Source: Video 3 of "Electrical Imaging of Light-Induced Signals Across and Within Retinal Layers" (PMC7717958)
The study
The authors lay 500 µm thick vertical slices of adult mouse (C57BL/6J) retina on a high-density CMOS microelectrode array, project light onto the photoreceptor layer through a 45° mirror, and map the local field potentials, varying stimulus duration, size and background.

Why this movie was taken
It is labelled "control-160 ms-global background": an untreated slice, with a small 160 ms light pulse (100 × 30 µm, 490 nm) on a dim, larger background (1,000 × 300 µm). This is not a light image: each pixel should be one electrode (16 µm spacing, array about 1 mm wide). Colour is extracellular voltage, from -0.17 mV (blue, negative, read as depolarisation) to 0.12 mV (red, positive, read as hyperpolarisation). Recordings were averaged over 12 repeats and smoothed for analysis. The printed clock runs from 0 to 800 ms, about 5 ms per frame; whether 0 ms is light onset is not stated. The slice outline, retinal layers and stimulus position are not marked.

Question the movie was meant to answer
Where and when does the voltage change across the slice with a small light pulse on a global background, and how far does any change extend?

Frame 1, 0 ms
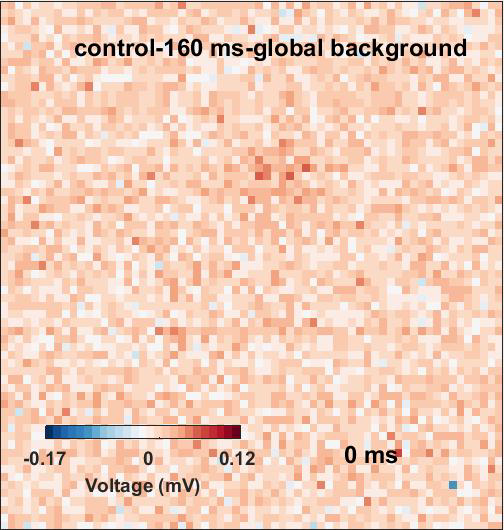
A vertical slice of mouse retina lies on the array, so its electrodes sample current flow from photoreceptors to ganglion cells. In darkness, cation current enters rod and cone outer segments. Light closes their cGMP-gated channels, so the cells hyperpolarise and release less glutamate. In other retinal work, this fall depolarises ON bipolar cells through mGluR6 and TRPM1, while OFF bipolar cells hyperpolarise. Horizontal and amacrine cells spread inhibition sideways, and ganglion cells provide the output. The 490 nm pulse lies near the absorption peaks of rods and M-opsin cones. The dim background should partly adapt the photoreceptors and engage lateral circuits, so the experiment asks how far a small signal travels under those conditions.

The slice now shows no organised wave: electrodes scatter around zero and no continuous negative region marks depolarising cells. One small patch, roughly 100 µm across, sits near +0.02 mV. It probably belongs to the stimulus: in companion recordings of what appears to be the same slice, a full-field pulse puts such positivity along a whole arc at clock 0. It is already at full size, though, and a 10 ms pulse gives none, so early loss of photoreceptor dark current is not a clean explanation; a remnant of the preceding repeat is as likely. The isolated strongly negative electrode is probably a faulty site.

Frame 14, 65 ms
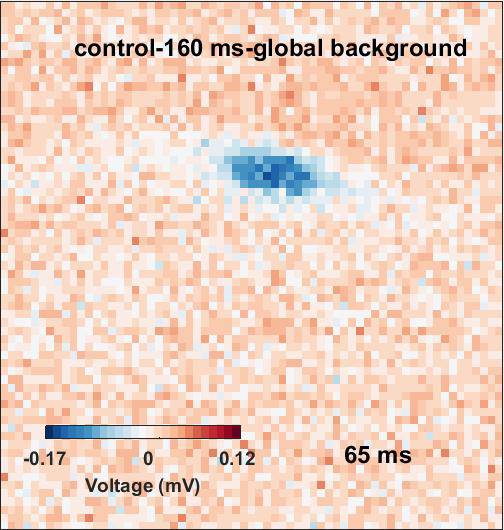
The slice now produces a localised inward-current response, most simply explained by depolarising ON bipolar cells. As photoreceptor glutamate release falls, mGluR6 signalling should let TRPM1 channels open; the cations entering their dendrites would make the nearby extracellular space negative. By 45 ms a weak negative region occupies the site of the early positive patch, and by 65 ms its core approaches the bottom of the voltage scale. It mainly deepens in place: the strong core spans roughly 180 × 80 µm, with weaker flanks along its long axis, probably parallel to the retinal layers. Distant tissue shows no comparable response. This suggests local synaptic drive plus passive or lateral spread, not a travelling wave, though other depolarising cells could contribute.

The positive patch was not a standing offset: it persisted to about 20 ms and reversed sign near 30 ms. It lay in the same narrow layer as the new sink, not beside it, so the postsynaptic cells or what was left from an earlier repeat explain it at least as well as a photoreceptor signal.

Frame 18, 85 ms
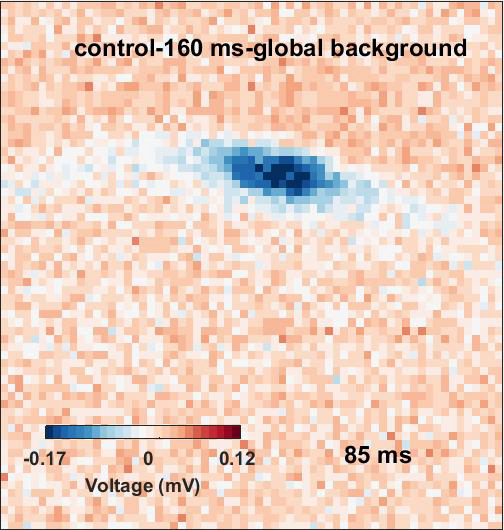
The depolarising cells keep strengthening their inward current, as expected if more TRPM1 channels open in ON bipolar cells while photoreceptor glutamate release stays low. Clipping at -0.17 mV begins with a few electrodes at 70-75 ms and covers a compact cluster by 85 ms, so the true peak is hidden. The strong core has grown only to about 220 × 100 µm, which still points to drive anchored at the stimulated site.

The new event is lateral: a faint, slightly negative band now follows an arc on both sides of the core, across most of the roughly 1 mm array. Its curvature probably traces a retinal layer. Simple volume conduction should spread more evenly across layers, so cells along the arc are probably responding weakly. Scattered light could drive them locally, or gap junctions and lateral synapses could carry the signal; the map cannot separate these. The earlier lack of distant response was therefore temporary, although the far signal remains close to zero.

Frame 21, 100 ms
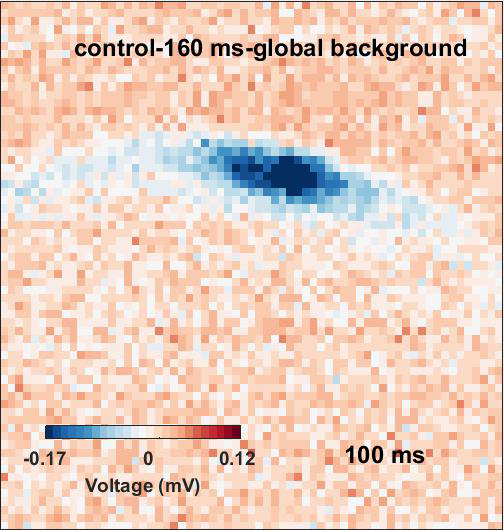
The stimulated cells are still adding inward current, with no sign of recovery yet. That fits a sustained drop in photoreceptor glutamate, with the slow mGluR6 cascade still opening TRPM1 channels in ON bipolar cells. The clipped electrodes have merged into a compact block about 90 µm across, with a smaller cluster beside it, and the strong core now spans roughly 280 × 110 µm. Its deepest part stays put, so the drive remains local.

Cells along the arc are also becoming more active: the band deepens on both flanks together, with no front moving outward. One far end is at least as negative as nearer stretches, which argues against simple decay from the core. Scattered light driving distant photoreceptors is a plausible cause, although uneven tissue contact could also matter. If the convex side faces the photoreceptors, as in the intact eye, the deeper tissue toward the ganglion cells shows little change; smoothing would hide spikes there.

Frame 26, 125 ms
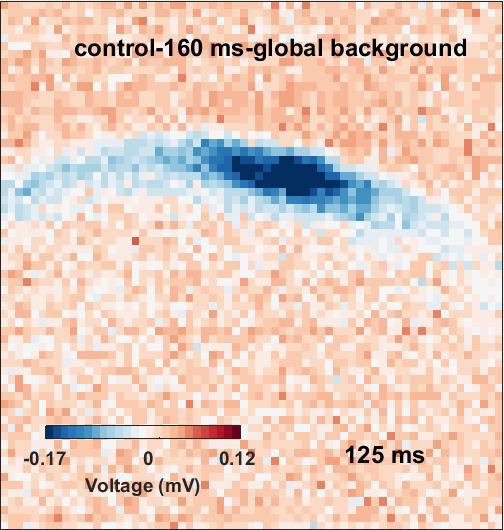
The stimulated ON bipolar cells are probably still gaining inward current, and more of their neighbours in the same layer now contribute. The clipped zone has lengthened along the layer to roughly 230 µm, and the strong core to about 380 µm, while its thickness remains near 110 µm. This growth follows the layer, but a rising response would also carry its weaker edges past the same voltage level, so it need not mean a spreading wave. If 0 ms is light onset, the pulse is still on, and the continued rise would fit slow rod-driven input.

Cells along the arc strengthen steadily too, forming a nearly continuous negative band. On one flank it reaches the array edge and keeps almost the same depth, about -0.05 mV, over its outer 300 µm; the other flank fades toward the edge. A plateau of this kind weakens simple decay from the core further; scattered light, coupling between cells or uneven electrode contact remain plausible. The concave-side tissue shows no matching positive band, so return current is probably diffuse.

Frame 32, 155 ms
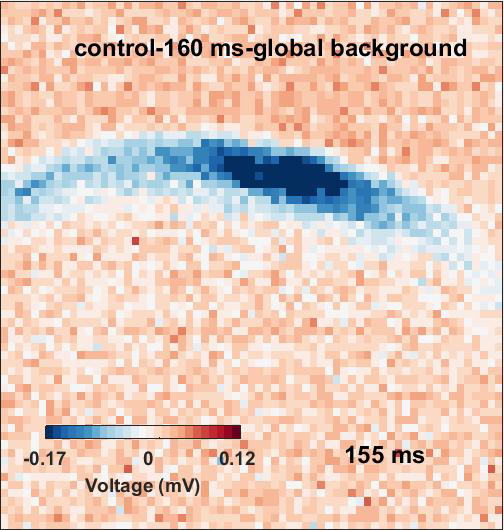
The stimulated ON bipolar cells probably hold or slightly increase their inward current, while their neighbours along the layer keep recruiting it. The clipped patch fills its gaps and gains only an electrode or two at its ends, reaching roughly 260 µm, and its thickness barely changes. The core may be nearing a plateau as TRPM1 opening balances the fall in glutamate, but clipping hides its centre.

Cells on both flanks keep strengthening in place, again without a moving front. Within about 200 µm of the core the weaker flank gains as fast as the stronger one or faster; beyond 300 µm it gains only half as much, so it falls further behind toward the array edge. Slow responses to scattered light fit this, as does gap-junctional or synaptic spread. If 0 ms is light onset, the pulse is about to end, so any decay should soon reveal how long the cascade outlasts the light.

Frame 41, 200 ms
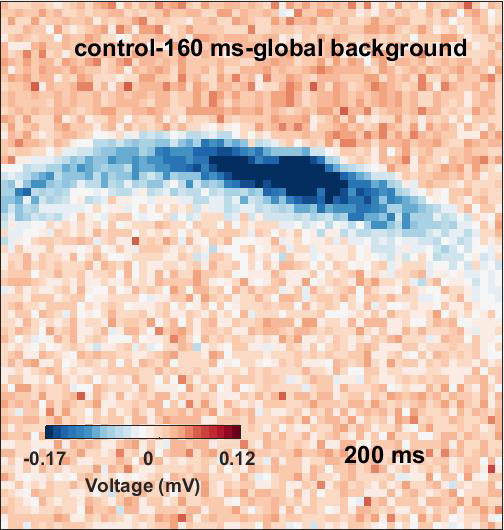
The ON bipolar cells probably stay depolarised with little sign of recovery, although recruitment at the core is now slow. The clipped patch fills its last internal gap by 170 ms and lengthens by only about two electrodes, toward the stronger flank; its opposite end and thickness barely change. If 0 ms is light onset, the pulse ended at 160 ms and the current has outlasted it by 40 ms. That would fit slow rod recovery, which keeps glutamate release low, plus the delay in reclosing TRPM1 channels, but clipping could hide an early decline at the centre.

Cells along both flanks gain inward current in place and level off together near 195-200 ms. The stronger flank holds about -0.075 mV over its outer 250 µm, with only one or two electrodes near the array edge much deeper, which keeps scattered light or coupled cells plausible. The convex side has become more positive gradually with the response, to about +0.02 mV beside the core, while the deep concave tissue stays near zero. Array-wide drift therefore does not explain it; return current or reduced photoreceptor dark current could.

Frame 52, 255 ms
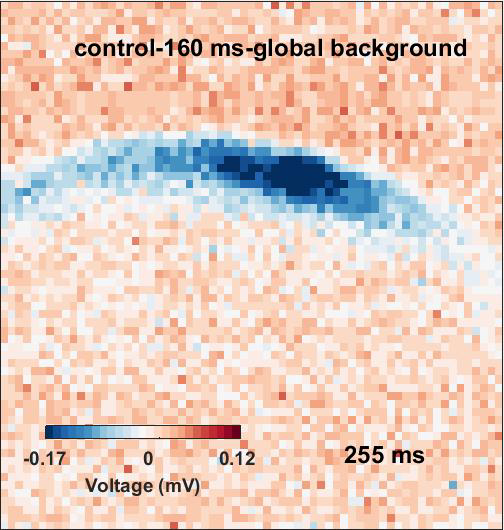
The depolarised cells have begun to recover, with inward current falling along both flanks and at the edges of the core. The flanks drop by about a fifth from their peak near 200 ms. The clipped patch is almost unchanged to 240 ms, then loses electrodes, and by 255 ms it is a solid block with a thinner stub toward the stronger flank. Probably, photoreceptors are restoring cGMP and glutamate release, so mGluR6 signalling recloses TRPM1 channels in ON bipolar cells. If 0 ms is light onset, the flanks turn about 40 ms after the pulse ends, and visible decline at the core follows some 40 ms later, although clipping could hide an earlier start there.

The stretches recruited late tend to drop out first, as expected when a graded response sinks back through the colour limit. Both flanks, including the stronger one's far end, fade in place without a retreating front, so they share similar slow kinetics. The positive convex side eases as the current falls, more clearly above the flanks than beside the core, which still allows return current or a photoreceptor signal as its source.

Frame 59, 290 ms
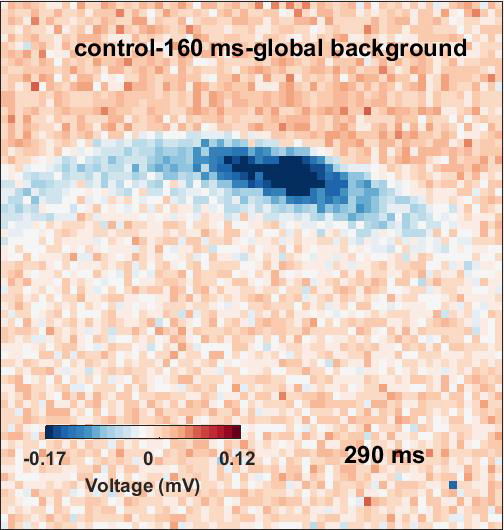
The cells along both flanks keep losing inward current, while the stimulated core holds on better and shrinks only slowly. The clipped patch loses electrodes steadily, from about 42 at 255 ms to 33 at 290 ms, and is still roughly 200 µm long. Its narrow neck opens and closes by an electrode or two, which is fluctuation near the colour limit and no sign of renewed current. The patch retreats at its end toward the weaker flank, and the distant arc becomes pale without a moving front.

Faster loss in the flanks fits weaker drive there: in other work, stronger flashes keep mouse rods saturated longer (PMC9880052), so ON bipolar TRPM1 channels beneath the pulse should reclose later. No rebound or second sink appears that would suggest easing lateral inhibition or a separate OFF response. The convex side declines above the flanks as the arc fades and stays more positive beside the core, so it broadly follows the nearby sink.

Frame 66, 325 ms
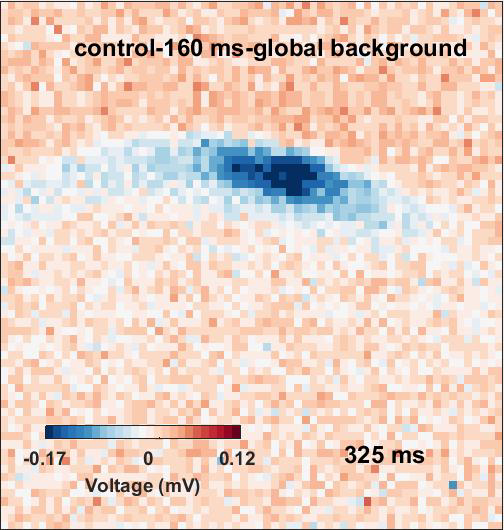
The stimulated ON bipolar cells now recover more visibly, probably as rods and cones restore cGMP and glutamate release, letting mGluR6 reclose TRPM1 channels. The clipped patch thins from 295 ms, splits by 310 ms, and by 325 ms is a block about 130 µm long with a few isolated electrodes toward the stronger flank. That stretch, among the last recruited, again drops out early. No new sink appears in another layer to suggest a separate OFF response.

Cells along both flanks continue to lose inward current in place, and the distant arc weakens to about -0.03 mV or less, under half its peak. The activity contracts toward the stimulated site, as expected if stronger light there delays photoreceptor recovery, although larger currents would also stay visible longer with the same decay rate. The convex side has eased slightly but remains positive, mostly beside the core.

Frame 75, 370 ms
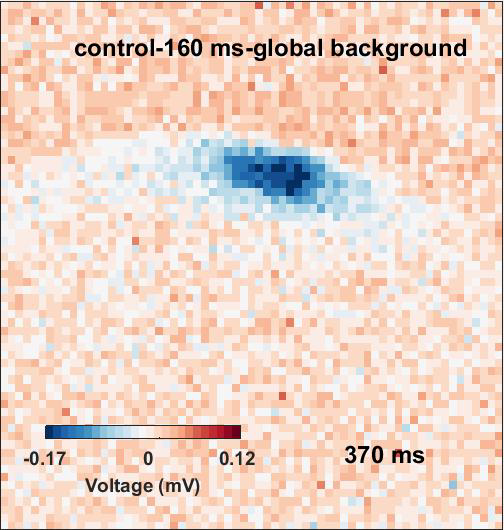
The stimulated ON bipolar cells now lose inward current more clearly, probably as recovering glutamate release lets mGluR6 close more TRPM1 channels. The clipped core changes little between 335 and 345 ms, then breaks up, and by 370 ms only a few small groups of electrodes remain at the limit, mostly on the weaker-flank side. The strong core shortens along the layer from roughly 290 to 210 µm, while its thickness changes little.

The stronger flank's distant cells, which peaked at about -0.075 mV, have fallen to about -0.022 mV, roughly 30% of their peak, while the core is still near -0.15 mV. With one shared proportional decay, the core's hidden peak would have to have been about -0.5 mV, so slower recovery beneath the pulse now looks more likely. Longer rod channel closure under brighter light would explain it. Drift does not account for the flank loss, because the deep tissue has moved slightly negative, not positive.

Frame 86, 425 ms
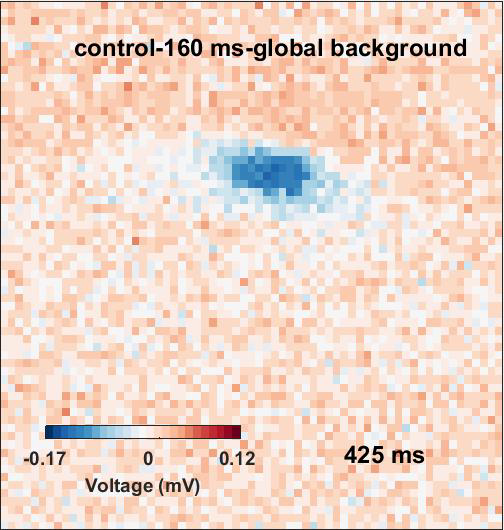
The stimulated ON bipolar cells continue a smooth, slow repolarisation, probably as recovering rods and cones release more glutamate and mGluR6 signalling closes further TRPM1 channels. The last electrodes leave the colour limit between 390 and 400 ms, so the whole core can now be read: most of it sits near -0.12 mV by 425 ms, with no rebound. At 265 ms after the pulse ends, if 0 ms is light onset, most of the current visible on this scale remains, which fits slow, rod-dominated recovery.

The strong core shortens to about 160 µm along the layer and stays roughly 80 µm thick, with a fairly even interior and steep edges. That supports a locally driven group of cells, although smoothing and current spread could make it wider than the pulse. The flanks fade further, to about -0.01 to -0.02 mV at a distance. The convex side beside the core has fallen back to about +0.01 mV, half its level at 200 ms, so it declines broadly with the sink, as return current or recovering photoreceptors would. Deep tissue stays level, so the core's recovery is not drift.

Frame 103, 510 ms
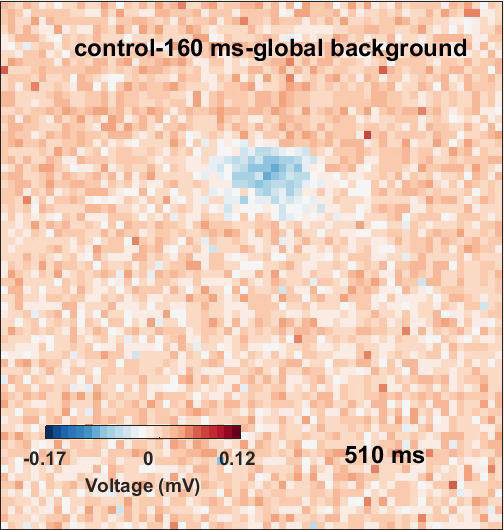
The stimulated ON bipolar cells now lose inward current substantially, probably as rods restore their dark current, glutamate release recovers and mGluR6 signalling closes more TRPM1 channels. Most of the core falls smoothly from about -0.12 mV to -0.05 to -0.08 mV, roughly halving in 85 ms with no undershoot or second response. A long hold followed by a faster decline fits a strongly driven photoreceptor or synaptic pathway leaving saturation, although clipping hid the earlier peak.

The core fades largely in place, still about 160 µm along the layer and 100 µm thick. This stable footprint supports a fixed local group of cells rather than a moving wave, and suggests that much of the earlier shortening came from fading edges. The side toward the weaker flank fades somewhat faster.

The distant arc is now lost in the background. Tissue across the array shifts up together by about 0.005 mV between 480 and 510 ms, as common drift would, but this is far too small to explain the core's recovery.

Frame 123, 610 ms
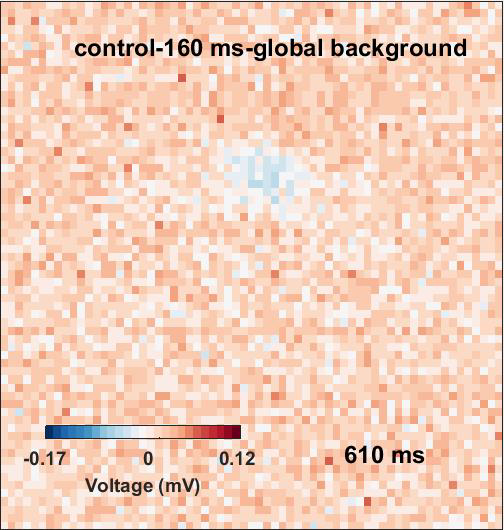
The stimulated ON bipolar cells are close to rest, having lost most of their remaining inward current, probably as rod and cone glutamate release nears its pre-pulse level and mGluR6 signalling closes most of the extra TRPM1 channels. With the background still on, that level should be partly light-adapted, not full darkness.

The core fades continuously from about -0.05 to -0.08 mV to roughly -0.02 to -0.04 mV, with the slowest change after about 575 ms. Measured against its slightly positive surroundings, it again loses about half its amplitude in 100 ms, so the slowing suits a roughly exponential return better than a new sustained current. It fades in place to a patchy remnant about 100 µm across, without overshoot or a second sink.

The arc is no longer distinguishable, so lateral activity ended before the stimulated site recovered. Background tissue stays steady, so drift cannot explain the core's fading. Recovery remains incomplete 450 ms after the pulse, if 0 ms is light onset.

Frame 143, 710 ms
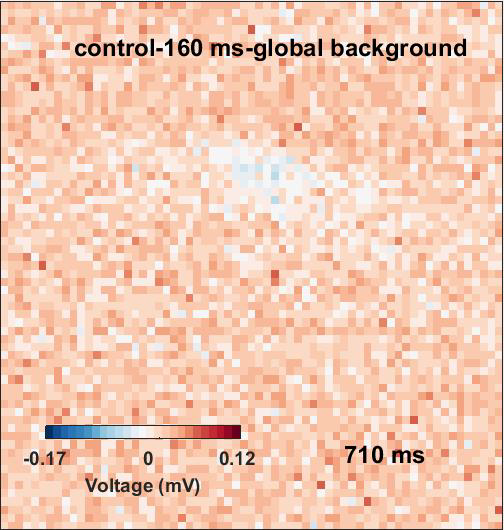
The stimulated ON bipolar cells barely recover further: the inward current slows to a tail. The core goes from about -0.03 mV at 610 ms to about -0.025 mV by 660 ms, then holds there. Against surroundings that have drifted slightly positive, this is still about a fifth of the readable maximum, so some cells are not back to rest. Slow shut-off in the most strongly lit rods would keep glutamate release slightly low and a few extra TRPM1 channels open; slow glial currents could also contribute.

From about 680 ms the inward current lengthens along the layer again. Cells on both flanks, silent at 610 ms, turn weakly negative by less than 0.01 mV, along the earlier arc and on both sides together. Slight upward drift elsewhere makes them easier to see but does not lower them, so cells there probably regain a weak inward current, perhaps through inner retinal or OFF pathways. Distant tissue off this layer shows no new organised response.

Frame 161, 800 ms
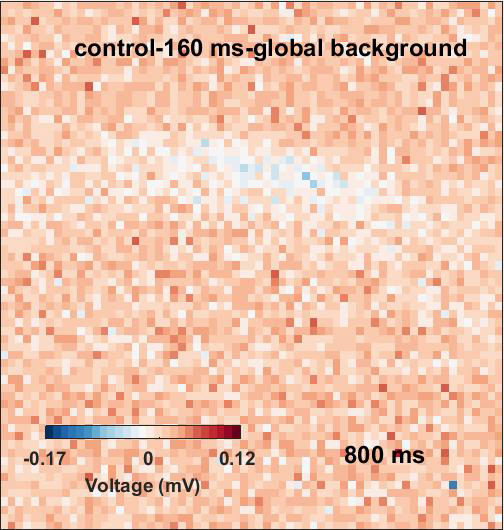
Cells along the same curved layer now carry a weak late inward current on top of the core's remaining tail. The old core is still the deepest part, at about -0.027 mV, but it has hardly changed since 660 ms; the gain is on the flanks, which reach -0.01 to -0.02 mV and blur its outline into a patchy band roughly 600 µm long. A few electrodes beside the old core become more negative and stay so from about 740 ms. Tissue off the layer drifts up to about +0.01 mV, which adds contrast but cannot make the flanks more negative.

A slow rod tail should stay strongest beneath the pulse and keep shrinking, so growth on the flanks suggests an additional source. Companion recordings of what appears to be the same slice also turn negative late, along the arc after a 160 ms pulse on a local background and at the stimulated site after a 10 ms pulse, so residual noise is unlikely. Inner retinal or OFF cells, easing lateral inhibition, or cells resettling under the background light could contribute. The change is far smaller than the main response. The single distant negative electrode is probably a recording fault.

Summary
Light closes cGMP-gated channels in photoreceptors and reduces their glutamate release. In other retinal work, this relieves mGluR6 signalling and opens TRPM1 channels in ON bipolar cells, probably the main source of the inward current here (reviews place a light-evoked ON bipolar sink at the outer plexiform layer, PMC10351385), although the map cannot identify cells. A small positive patch of about +0.02 mV, present from the first frame to 20 ms and of uncertain origin, gives way to a sink in the same layer by 40-45 ms. This passes the colour limit from 70-75 ms and stays there in part until about 390 ms. Cells along a curved band, probably a retinal layer, join from about 85 ms, strengthen without a moving front, peak together near 200 ms and fade. The convex side turns positive with the response and declines with it. The core is near -0.12 mV at 425 ms, roughly halves by 510 ms and settles at about -0.025 mV from 660 ms. This suits slow recovery of rod-driven glutamate release. From about 680 ms a weak negative band returns along the same curve.

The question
The movie answers this largely. Voltage changes most in one fixed region: a strong core about 380 µm long and 110 µm thick at 125 ms, shrinking to about 160 µm by 425 ms. Weaker activity extends along the layer across most of the roughly 1 mm array, at about -0.075 mV on the stronger flank at 200 ms. Across the layers it stays narrow; the concave side shows no comparable response. The main response runs from about 40 to 640 ms, followed by a small tail and a weak late band. In a companion recording of what appears to be the same slice, the same 160 ms pulse on a local background drives nearly the whole arc to the colour limit, so the global background goes with a smaller lateral response. A 10 ms pulse on a local background stays within about 260 µm, so spread also depends on duration. The true peak is clipped, and layers and light onset are unmarked.

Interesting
1. The flanks recover before the core: by 370 ms the distant stronger flank is down to about 30% of its peak while the core is still near -0.15 mV. Photoreceptors under brighter light may recover more slowly, as mouse rods do after saturating flashes (PMC9880052). I am fairly confident of the difference, less of its cause. Unclipped traces at several intensities, with L-AP4 to block mGluR6-driven responses, would test it.

2. The stronger flank does not decay with distance: its outer 250-300 µm stays level, at about -0.05 mV (125 ms) and -0.075 mV (200 ms). Simple decay from the core does not explain this; scattered light, cell coupling or uneven contact could. In a companion Cx36-knockout slice the far flanks stay small with a 160 ms pulse on a local background, which leans toward coupling, but its whole response is weaker. Shifting the pulse, measuring scatter and adding the gap-junction blocker meclofenamic acid to this slice would separate these.

3. A late band, roughly 600 µm long, grows on the flanks while the old core stays level (800 ms). Late negativity recurs in two companion recordings, so I am fairly confident it is real, but not of its source: inner retinal or OFF cells, or easing inhibition, could produce it. Longer recordings, no-pulse trials and blockers of ionotropic glutamate, GABA and glycine receptors would test it.

